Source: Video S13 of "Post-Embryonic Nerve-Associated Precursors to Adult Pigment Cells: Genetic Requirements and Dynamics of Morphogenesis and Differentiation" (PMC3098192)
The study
The authors use markers, dye labelling, mutants and time-lapse imaging to ask where the precursors of adult melanophores (black pigment cells) reside in zebrafish larvae, and which genes their development needs.

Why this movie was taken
It is one of a set of time-lapse movies comparing wild-type and mutant larvae during the larval-to-adult transformation. This one is an erbb3b mutant; erbb3b encodes a neuregulin receptor, and these mutants were already known to have few adult melanophores. The Tg(mitfa::GFP) reporter marks cells of the melanophore lineage and precursors shared by melanophores and iridophores; GFP is shown in greyscale (bright). The paper notes that xanthophores autofluoresce weakly in the GFP channel and that iridophores can reflect light. Trunks were isolated, cultured ex vivo at 28.5°C and imaged on an inverted epifluorescence microscope every 20 or 30 min for 18-24 h; the exact interval here is not stated. Single panel, presumably a lateral view; no clock or scale bar visible in the supplied frames. Coloured arrowheads and an arrow were added by the authors to point out individual cells.

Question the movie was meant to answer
How are mitfa::GFP+ cells distributed in an erbb3b mutant trunk, and what do individual cells do over time?

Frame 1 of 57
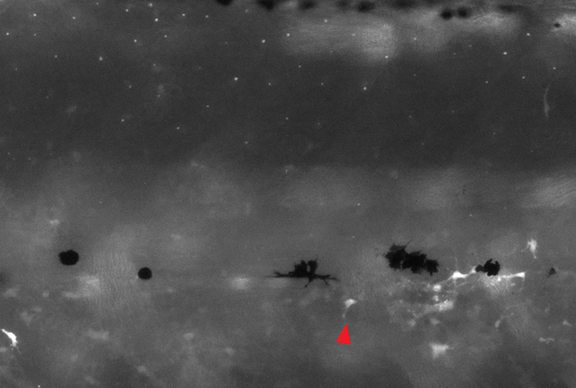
This trunk is building adult pigment with a damaged supply line. In normal larvae, neural-crest-derived precursors persist after the embryonic pattern forms. During the larval-to-adult transformation they divide, spread through the flank and differentiate. Mitfa is the transcription factor that commits cells to the melanophore fate, so mitfa::GFP reports that lineage, along with precursors shared with iridophores. Erbb3b receives neuregulin signals, and earlier work indicates that it is needed, already in the embryo, to establish the adult precursors. The movie asks which cells remain without it, and whether they can still move, divide or differentiate.

At the start, GFP+ cells are scarce and unevenly distributed. Several bright cells, joined or overlapping through long thin processes, gather around melanophores in a row along the flank, probably near the horizontal myoseptum. Elsewhere there are only scattered cells, including the arrowheaded one, whose small body sends a thin process away from that row. The weaker, blurred patches may be autofluorescent xanthophores or cells out of focus. The black melanophores are probably embryonic/early larval survivors; their melanin blocks light, and their outlines range from round, with pigment presumably drawn inward, to branched. One frame cannot show whether the GFP+ cluster arose from a few local founders, or whether its cells migrate.

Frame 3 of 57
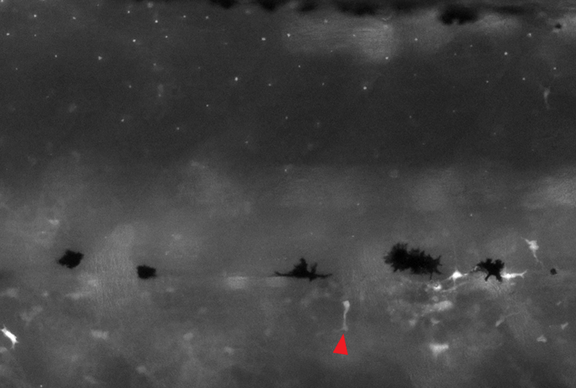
The arrowheaded GFP+ cell is polarizing along one axis, so loss of Erbb3b has not abolished its ability to remodel. Its process lengthens steadily away from the melanophore row, presumably ventrally, and ends in a small swelling, while the sideways corner of the cell body is withdrawn. The body has barely advanced, so this is leading-process extension rather than completed migration. Actin-driven protrusion, with microtubules supporting the shaft, is the likely machinery. The GFP+ cell above the right end of the row also sends out a thin process, while the bright cells within the cluster largely hold their positions.

The rounded melanophores become angular and the rightmost large one spikier. This fits melanosomes moving outward along microtubules within existing cells, rather than new melanin or migration, though changes in cell shape could contribute. Loss of nerve-driven aggregation after isolation, or a response to light, might explain it. No GFP+ cell visibly divides.

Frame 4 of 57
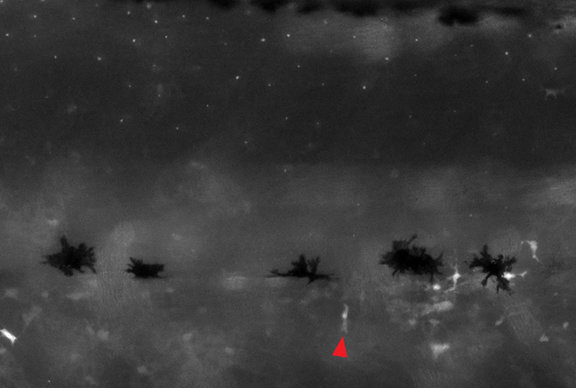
The flank melanophores are dispersing their pigment quickly and almost together. The two compact cells at the far end of the row from the GFP+ cluster become broad and branched within one interval, and the melanophore beside the cluster fills longer arms. Their centres barely move, which strengthens the case for melanosomes running outward along microtubules into existing processes. A shared trigger, such as lost nerve input or light, is likely. Spreading melanin can also mask GFP+ cells nearby.

The arrowheaded GFP+ cell now shifts its bright body along the process it had extended, leaving a thin trailing strand toward the row. This looks like the start of real translocation, probably actomyosin pulling the nucleus forward, so the cell can move without Erbb3b, at least over this short distance.

Other GFP+ cells reshape in place: the one above the row shortens its process, one in the cluster sends out new branches, and the faint dorsal cell reorients lengthwise. None visibly divides.

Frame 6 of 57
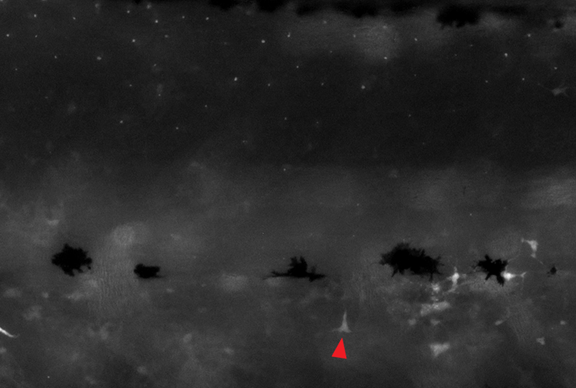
The melanophores now draw their pigment back in. Most of the change comes within one interval and then largely holds: the two at the end of the row far from the GFP+ cluster become compact, and the one beside the cluster loses its long, filled arms. At the cluster end of the row, a faint dark smear condenses into a small dense spot, probably a sparsely pigmented melanophore aggregating its melanosomes, not a new cell. This reversal weakens my earlier suggestion that lost nerve input drove dispersion; a fluctuating light or cAMP-linked signal fits better, though the frames cannot identify it.

The arrowheaded GFP+ cell gathers its body into the front of its process. That front spreads into a broad foot with small side protrusions but hardly advances, while the tail tapers and shortens. The cell seems to be completing one step of movement and perhaps probing for its next direction. The GFP+ cell above the row extends a fine process toward the condensed spot. No division is visible.

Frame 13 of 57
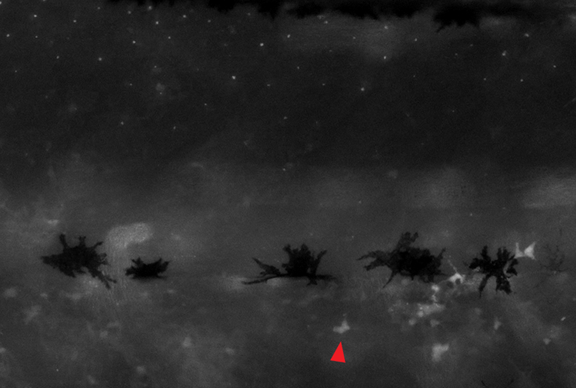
The few GFP+ cells left without Erbb3b appear to be entering division. The arrowheaded cell withdraws its long process, rounds into a compact bright ball in frame 9 alone, and is spread again by frame 10. This fits mitotic rounding, with adhesions released and the actomyosin cortex stiffened. Respreading without fragments argues against death, but two daughters are not clearly resolved. The retraction I read as the end of a migratory step was thus probably preparation for mitosis. Within the cluster, the cell between the two melanophores likewise rounds at frame 11 and then re-extends processes. So some proliferative capacity probably remains, though from very few founders.

The bright cell beside the rightmost melanophore seems to move up its edge, appearing compact at frame 11, then stretching toward the GFP+ cell above the row. Melanin may hide part of it. Two outlying cells, one in the dorsal flank and one in the ventral flank far from the cluster, travel out of the field, so movement is not confined to the cluster.

The melanophores redisperse pigment from frame 8. The dense spot opens into a faint branched cell, supporting its identity as a sparsely pigmented melanophore.

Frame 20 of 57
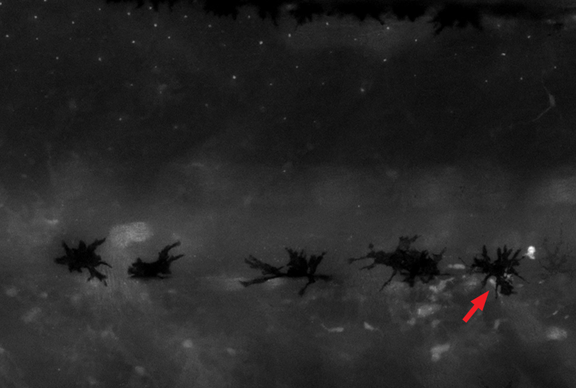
The arrowheaded GFP+ cell has now produced two cells, so loss of Erbb3b has not abolished proliferation. It stretches lengthwise by frame 15, appears as two adjacent bodies at frame 17, and these then move apart along the flank. Because no second rounding is seen, cytokinesis probably followed the frame 9 rounding, with the daughters separating late. The cluster cell that rounded at frame 11 likewise resolves, by frame 14, into an upper body between the melanophores and a lower one, probably its daughters, though neighbours overlap.

Migration also persists: by frame 16 a slender GFP+ cell with long processes comes into the dorsal flank from outside the field, probably the dorsal cell that had left it.

The arrowed GFP+ signal lies among the arms of the rightmost melanophore, where melanin partly hides it. On that melanophore's other side a smooth GFP+ body is present again by frame 15, then breaks into bright specks within one interval at frame 20, perhaps by fragmentation or masking. The GFP+ cell above it shrinks, then abruptly becomes a very bright sphere with a small attached bleb or body. Mitosis and early apoptosis are both possible; whether it respreads or fragments should tell.

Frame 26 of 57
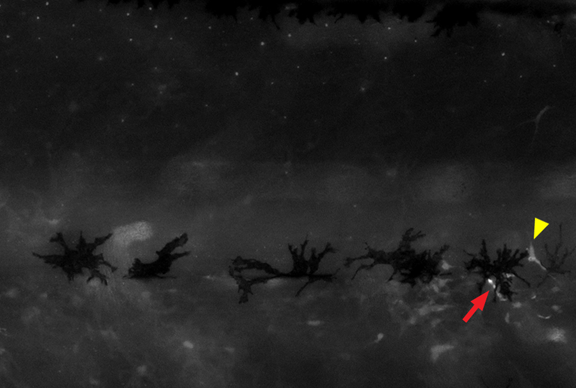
The bright sphere above the rightmost melanophore was probably a mitotic cell, because it respreads within one interval instead of fragmenting. From frame 21 two lobes lie end to end and stay distinguishable until about frame 25, so they may be daughters, or two overlapping neighbours. By frame 26 this now arrowheaded GFP+ signal is slender, with one process pointing dorsally and another reaching toward the sparsely pigmented melanophore, which argues against immediate apoptosis.

Just ventral to the cluster, a broad, pale, speckled cell gives way to two adjacent round bodies at frame 22, which flatten back into one patch. This fits cytokinesis, but its size, weak granular signal and lack of travel suggest an autofluorescent xanthophore, so it says little about the GFP+ lineage.

The upper cluster cell contracts against the large melanophore. The earlier sister pair moves farther apart, their separation rising more than twofold by frame 23 and then holding, one sister heading toward the cluster and ventrally.

The arrowed signal brightens steadily without moving, perhaps through rounding, less melanin masking, iridophore reflection, or a cell rising from deeper tissue near the myoseptum. The speckled signal opposite does not scatter progressively, which weakens the case for fragmentation there. Melanophore pigment keeps fluctuating.

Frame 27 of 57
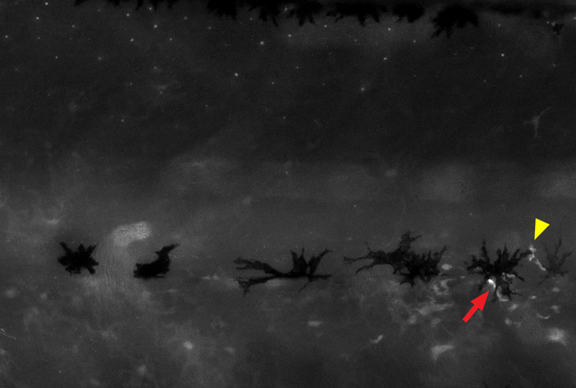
The arrowheaded GFP+ signal now behaves as two parts. The dorsal process and body break into bright lumps within one interval, while the lower part, running toward the sparsely pigmented melanophore, stays a continuous, smooth strand. This could be early fragmentation of one cell beside an intact sister or neighbour, since two lobes had been distinguishable there, or a single cell retracting unevenly. It weakens my frame 26 argument against apoptosis: the earlier respreading did not guarantee survival. Later scattering or loss of the lumps would favour death, while renewed smooth processes from them would favour recovery.

The arrowed signal grows brighter and more extended, with a curved tail under the melanophore, although that melanophore's pigment shifts little. Unmasking therefore seems a less complete explanation than rounding, emergence from depth or iridophore reflection. The slender dorsal cell shortens into a branched, three-armed shape, probably sampling directions.

The three melanophores away from the cluster aggregate pigment clearly, their pigmented areas falling by about a quarter to two fifths, while the two beside the cluster lose only about 15%, so individual cells respond unequally to any shared cue.

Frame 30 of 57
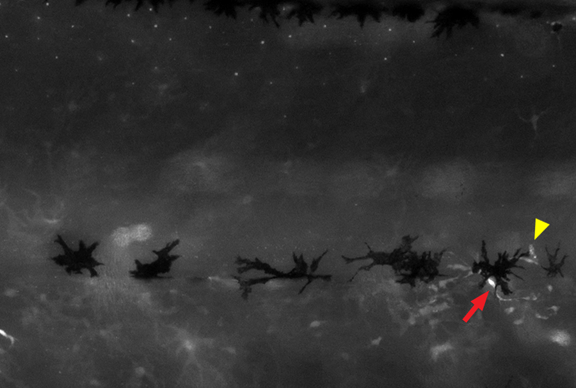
Part of the arrowheaded GFP+ signal is now probably a dying cell, while the part beside it persists. The upper body separates into a small clump and detached pieces by frame 28, and by frame 30 these are a speckled remnant. No smooth process regrows from them, so fragmentation fits better than retraction, perhaps apoptosis with debris being cleared, though no engulfing cell is visible. Just ventral to the pieces, a smooth, elongated GFP+ body is still in place at frame 30, one end pointing toward the sparsely pigmented melanophore. It is probably a sister or neighbour. The death thins an already small lineage; one cell cannot show whether missing Erbb3b, culture or imaging stress is responsible.

Other GFP+ cells remain active. The compact upper cluster cell elongates from frame 29 and sends branches toward the large melanophore. A bright, slender cell comes back into the ventral flank far from the cluster, probably the one that left the field earlier. The dorsal cell keeps reshaping its arms with little travel. The arrowed signal stays bright, while the specks on the melanophore's other side fade, through masking or loss of that cell.

The farthest melanophore redisperses pigment after frame 28, whereas the sparsely pigmented one aggregates, so a single shared cue cannot explain these shifts alone.

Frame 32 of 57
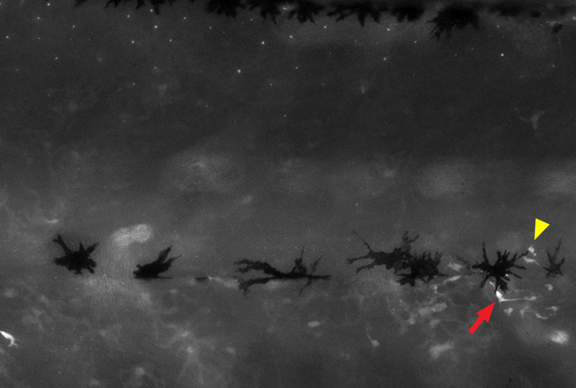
The arrowed GFP+ cell migrates out from beneath the large melanophore, moving its body into a process that was already in place. At frame 30 its compact body still sits against the melanophore's ventral edge, where it has brightened without moving for many frames. By frame 31 it has narrowed and slid to the base of the curved tail, and by frame 32 it is nearly clear of the dark arms, with a short strand behind and a long, straightened process along the flank. Actomyosin pulling the nucleus forward is the likely mechanism. This coherent travel makes iridophore reflection unlikely as the main source of the earlier signal: it was probably this cell emerging, perhaps from deeper tissue near the myoseptum, as wild-type cells do in a companion movie. Erbb3b loss therefore leaves a surviving cell motile.

The other arrowheaded cell stays a cluster of small bright pieces, which further supports death, while the smooth body beneath it sends a fine process toward the sparsely pigmented melanophore. That melanophore aggregates at frame 31 into a mass several times larger in area than its compact spot at frame 7, yet similarly dark, so it has probably been making melanin. A small dark body also appears on the row between two melanophores far from the cluster, either pigment filling an existing process or a newly melanizing cell.

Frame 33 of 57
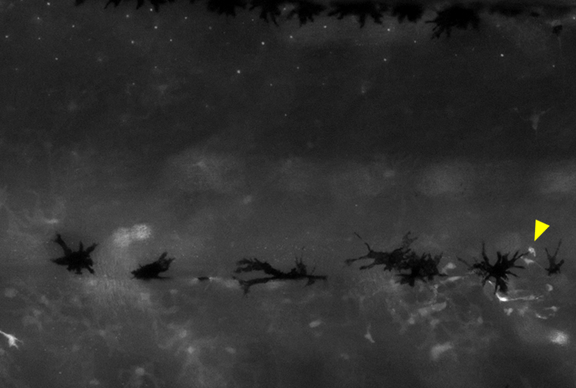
The GFP+ cell leaving the large melanophore continues its step, feeding its body into the long process along the flank. The body, which sat at the bend in frame 32, is now drawn out and flattened at the base of that process, with a tapered tail curving back to the pigmented arms. The process tip thins and frays, perhaps testing the substrate, without clearly extending. This fits nuclear translocation behind a set leading process.

Far from the cluster, the bright ventral flank cell edges inward and opens a branched front while a thin tail trails behind, so motility without Erbb3b is not confined to the cluster.

The arrowheaded remnant becomes a small, hollow-looking curl, consistent with debris being compacted or perhaps engulfed. Just beneath it, the smooth GFP+ body keeps a fine process toward the sparsely pigmented melanophore, so it still looks like a surviving neighbour or sister, although a recovered part of the same cell cannot be excluded.

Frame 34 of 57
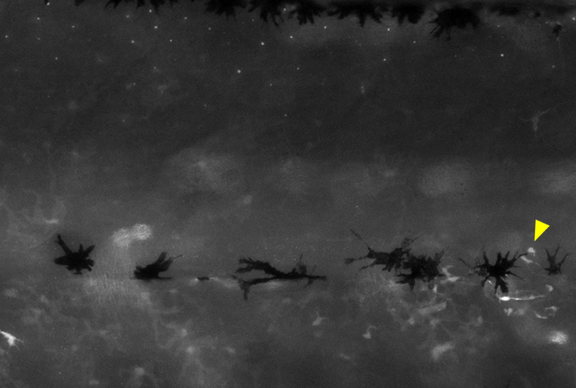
The GFP+ cell that left the large melanophore has nearly finished loading its body onto the leading process. The bend in its body is gone: the soma is now a compact oval in line with the process, the curved tail toward the pigmented arms has faded and shortened, and the frayed shaft has become straighter and brighter, with a swelling partway along. The tip gains little ground, so the cell is mainly retracting its rear and moving its contents forward, probably by actomyosin contraction, rather than advancing its front.

In the cluster, the spindle-shaped cell facing the large melanophore withdraws its long process and broadens, while the rounder cell above it becomes angular and touches or overlaps it. These cells remodel without clear travel, and neither rounds up to divide.

The arrowheaded remnant closes into a denser blob, while the smooth body beneath retains its fine process. That persistence favours a surviving neighbour or sister beside compacting debris, though recovery of part of the same cell remains possible.

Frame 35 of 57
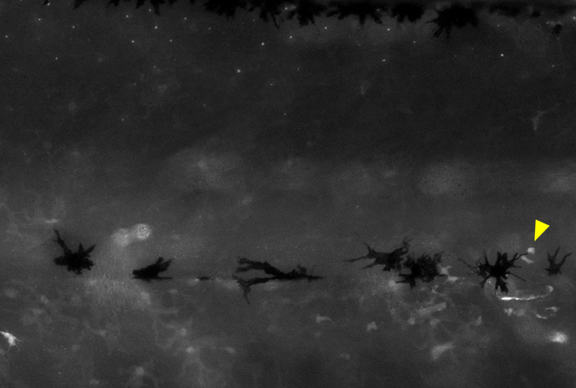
Little changes in the lineage's behaviour over this interval, and the GFP+ cells mostly reshape in place. The cell that left the large melanophore keeps its body at the base of the straight flank process, whose tip gains no clear ground, so it seems to be pausing after translocation.

Two small, isolated GFP+ cells ventral to the row remodel: the one nearer the cluster draws into a compact body, while the other flattens lengthwise. They are the sisters of the earlier division, which can be followed continuously since they separated, so both daughters have survived and remain motile. The compaction could be process retraction or early mitotic rounding, and one frame cannot separate these. The ventral cell far from the cluster shortens its fine front processes, so its inward advance has stalled, and the dorsal cell pulls in its arms.

Beside the arrowheaded remnant, the smooth body's fine process is now hard to see. Its outline is still intact, so this may be simple retraction.

Several melanophores lose their finest pigmented tips, a slight aggregation within the fluctuation already seen.

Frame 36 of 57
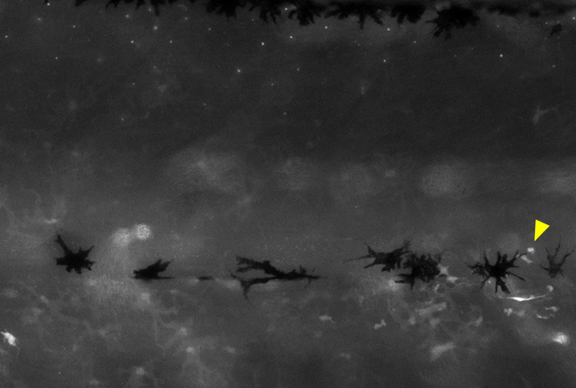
The GFP+ cell that left the large melanophore resumes its travel. Its bright body advances along the straight process and tapers at both ends, leaving a faint trailing strand, while the distance to the process tip shrinks. The pause I inferred at frame 35 was therefore brief. The body again gains more ground than the front, which fits stepwise actomyosin-driven translocation along an anchored process.

Ventral to the row, the compact cell nearer the cluster reopens into an irregular, lobed shape and shifts slightly toward the cluster. This makes process retraction and re-extension likelier than the mitotic rounding I had left open. The dorsal cell spreads its arms again, whereas the ventral cell far from the cluster contracts further.

The arrowheaded remnant remains a small, dense piece. The smooth body beneath it persists without a clear process, so its viability is unresolved. The sparsely pigmented melanophore disperses its melanin into finer, paler arms, while the other melanophores change little.

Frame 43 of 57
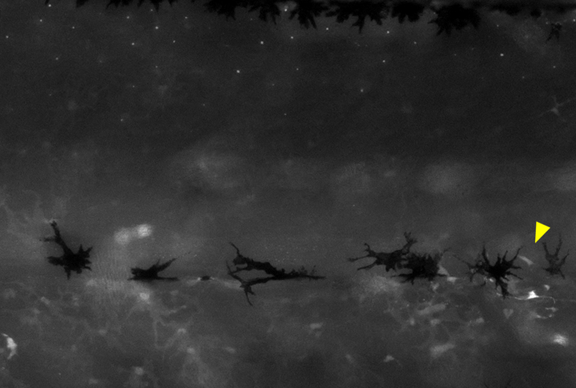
The dying arrowheaded cell is now cleared, while the cell beside it survives. The dense remnant holds together through frame 38, breaks into lumps at 39 and specks at 41, and is gone by 42, consistent with apoptotic debris being engulfed or dispersed, though no engulfing cell is visible. The smooth body beneath it instead lengthens into an intact spindle. It is probably a neighbour or sister of the dead cell; if a sister, one daughter died after the frame 20 division.

The small GFP+ cell ventral to the cluster, one of the sisters from the first division, stretches dorsoventrally by frame 38, travels ventrally until frame 41, then halts. So a daughter born without Erbb3b can still take a directed step. The cell that left the large melanophore gains only a little ground, contracting into a compact, angular body between a trailing strand and a long fine process. The dorsal cell shifts and extends slender arms.

Several melanophores gradually fill longer arms, renewing pigment dispersion. No clear division is seen.

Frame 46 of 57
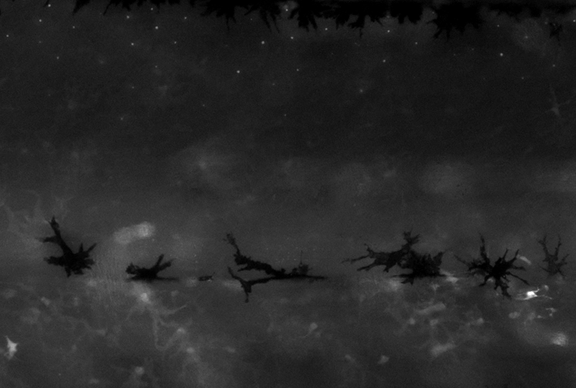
The GFP+ cell that left the large melanophore stops advancing and reorganizes its ends. Its body stays in place while the long trailing strand shortens at frame 45, and its straight front process gives way to a forked one, with one branch rising toward nearby bright beads. This looks like rear retraction followed by probing in a new direction, so the formerly stable leading process is not a fixed track. A new melanophore arm nearby could hide part of the strand.

The cluster cell beside the other melanophore loses its dorsal projection and flattens along the row, perhaps partly masked by melanin. The dorsal flank cell narrows toward a dorsoventral shape.

The spindle-shaped survivor remains intact without clear travel. Below the row, a faint heart-shaped signal opens into two lobes, but it was already two-lobed by frame 34 and separate at frame 42, so this is reshaping or overlap of two small bodies rather than a division. On the row far from the cluster, the isolated dark body enlarges and sends out fine dark branches, through melanosome dispersion, new melanin or both. Melanophores continue uneven pigment shifts.

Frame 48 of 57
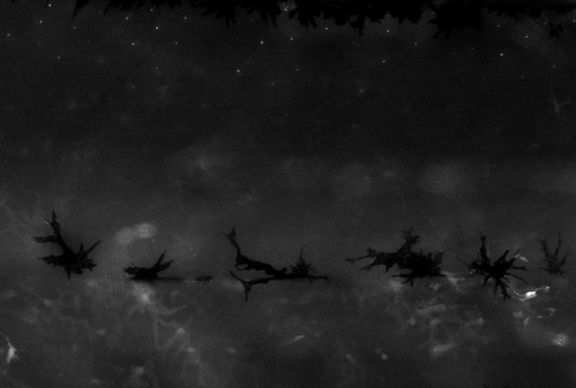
Cells far from the cluster are repolarizing now, so protrusive activity persists late in culture without Erbb3b. The GFP+ cell in the ventral flank far from the cluster, stubby at frame 46, tapers and lengthens a thin dorsal process by frame 48. Its body barely moves, so this is probably actin-driven probing that could precede a step. Below the middle of the melanophore row, the sister that had stayed behind after the first division rounds, then stretches into a spindle along the flank within one interval and shifts away from the cluster. Both daughters of that division are therefore still alive and motile.

The GFP+ cell beside the rightmost large melanophore loses its fork: its body elongates along the flank and one smooth, upturned process remains. It seems to have kept one of the two directions it was testing, though it has not yet advanced.

The two melanophores farthest from the cluster fill longer arms, and their neighbour opens a side tuft, consistent with renewed melanosome dispersion. No division is evident; the field dims overall, so fainter GFP need not mean reporter loss.

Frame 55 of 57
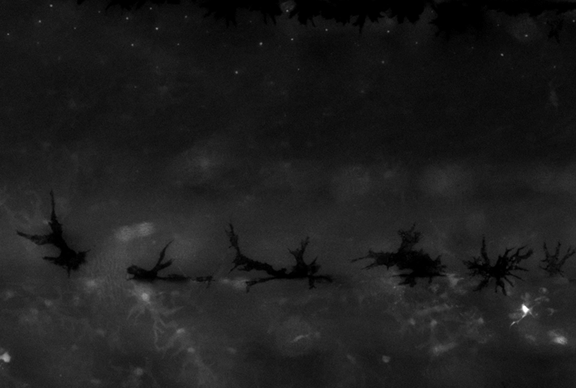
The GFP+ cell beside the rightmost large melanophore makes a sharp turn, so without Erbb3b it can still repolarize and move late in culture. It extends a ventral process at frame 49, loses the upturned one by frame 50, then draws its body into the new branch by frame 51. The upturned process was thus only transient. By frame 53 it becomes star-shaped with several thin processes, and by frame 55 its body is compact with one long ventral process dominating. It is probably sampling directions again after the step; the remaining processes argue against mitotic rounding so far.

The ventral cell far from the cluster withdraws its dorsal process and rounds near the field's edge, so that probe led to no inward step; early mitosis remains possible.

The GFP+ survivor slides in among the large melanophore's dorsal arms, and from frame 51 only flecks of it show in the gaps, a few still visible at frame 55 as those arms fill with pigment. Melanin masking is likelier than sudden death, but fragmentation cannot be excluded. Melanophores elsewhere along the row also lengthen pigmented arms, and the isolated dark body between two of them is now larger and branched.

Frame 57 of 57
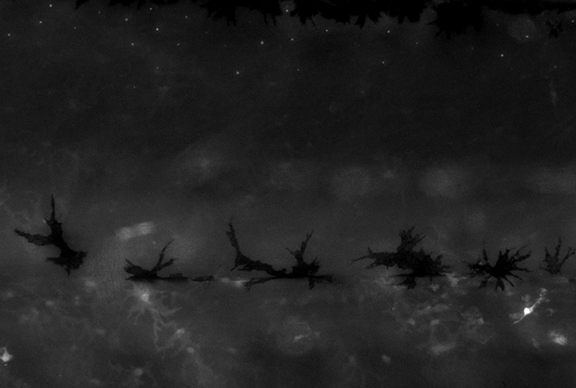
The GFP+ cell beside the rightmost large melanophore polarizes yet again, this time back toward the row. Its side processes are withdrawn and its ventral process thins and shortens, while a dorsal one lengthens at frame 56 and by frame 57 forms a long, beaded arm ending among the faint bright patches there. The body stays put, so this is actin-driven probing rather than a step, and the ventral process that dominated at frame 55 was only transient.

The ventral cell far from the cluster reopens from its rounded shape into an angular one with short spikes, which makes early mitosis less likely than retraction and re-extension. The GFP+ survivor among the large melanophore's dorsal arms shows only faint specks and no body, so its fate stays unresolved. Melanophore arms change only slightly.

Overall, the GFP+ cells left without Erbb3b can move, probably divide and sometimes die, but they remain few and local. None of the bright ones visibly became melanized, yet the sparsely pigmented cell beside the cluster, a small spot at the start, is now a broad dark star, and a second dark body has appeared on the row. Some melanin production therefore probably continues. This favours a shortage of precursors over general immobility, though only comparison with wild type could establish it.

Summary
In normal larvae, neural-crest-derived precursors divide, spread and differentiate into adult pigment cells. In this erbb3b mutant, bright mitfa::GFP+ cells stay few and gather mainly around melanophores at one end of the flank row. The interval is not stated; 57 frames in 18-24 h suggests about 20 min per frame, so the times are approximate.

The first arrowheaded cell extends a process and translocates (frames 3-6, 1-2 h), rounds at frame 9 (about 3 h), and appears as two separating cells by frames 17-20 (5-6 h); both daughters can be followed to the end. A cluster cell rounds at frame 11 and is two bodies by frame 14. A cell above the row becomes a bright sphere at frame 20 and respreads as two lobes; from frame 27 (about 9 h) the upper part fragments and its debris is gone by frame 42 (14 h), while the smooth lower part survives as a spindle until melanophore arms hide most of it. The arrowed cell brightens in place, emerges from beneath a melanophore at frames 30-34 (10-11 h), then turns repeatedly until the end. Throughout, existing melanophores disperse and aggregate pigment.

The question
The movie answers partly. Bright GFP+ cells are sparse and clustered near one end of the row, with isolated cells elsewhere; this persists from frame 1 to 57. Individual cells migrate (frames 3-6, 30-36, 37-41, 49-55). At least two probably divide (frames 9-17 and 11-14), and the frame 20 sphere may be a third. The late separation of the first pair resembles a division in the paper's wild-type movie, where daughters stay linked for several frames. One probably dies (frames 27-42), fragmenting and vanishing much like dying cells in its kita movie. Thus Erbb3b is not absolutely required for motility or, probably, division. No bright GFP+ cell clearly becomes a melanophore. Scarcity is clear within this field, and the paper's wild-type movies show GFP+ cells over much more of the flank, but stage and magnification may differ; precursor shortage is favoured, not proved. Melanin masking, autofluorescence and dimming blur counts. A dorsal and a far ventral cell leave the field and probably return, so they should not be counted as new arrivals. The patch that splits at frame 22 is probably a xanthophore.

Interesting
1. The emerging cell repeatedly replaces its leading process (frames 45-57). It may lack stable directional cues, or simply be exploring. Its brightening before it moves could mean unmasking or emergence from deeper tissue, as wild-type cells do near the myoseptum. The behaviour is clear; a link to Erbb3b is a guess. Tracking turning rates in z-stacks of wild-type and mutant trunks, with mosaic erbb3b rescue, would test it.

2. Probable death follows soon after a bright, rounded stage (frames 20-30), while a body beside it survives. They may be unequal daughters or two neighbours. Failed division, loss of survival signals, or culture or light stress could explain the death. I am fairly confident of death, not of its cause. Caspase and nuclear reporters, with varied light exposure in both genotypes, would help.

3. Two pigmented cells seem to gain melanin. The sparsely pigmented one beside the cluster aggregates to a spot at frame 7 but to a mass about four times larger in area, and as dark, at frame 31. A dark body absent until about frame 28 lies between two far melanophores and grows and branches by frame 57. The first is probably a maturing melanophore; the second may instead be pigment filling an existing process. About 20 melanophores normally arise late at the horizontal myoseptum [PMC2699538], so these need not be adult-type. A membrane label and a tyrosinase inhibitor would separate the alternatives.

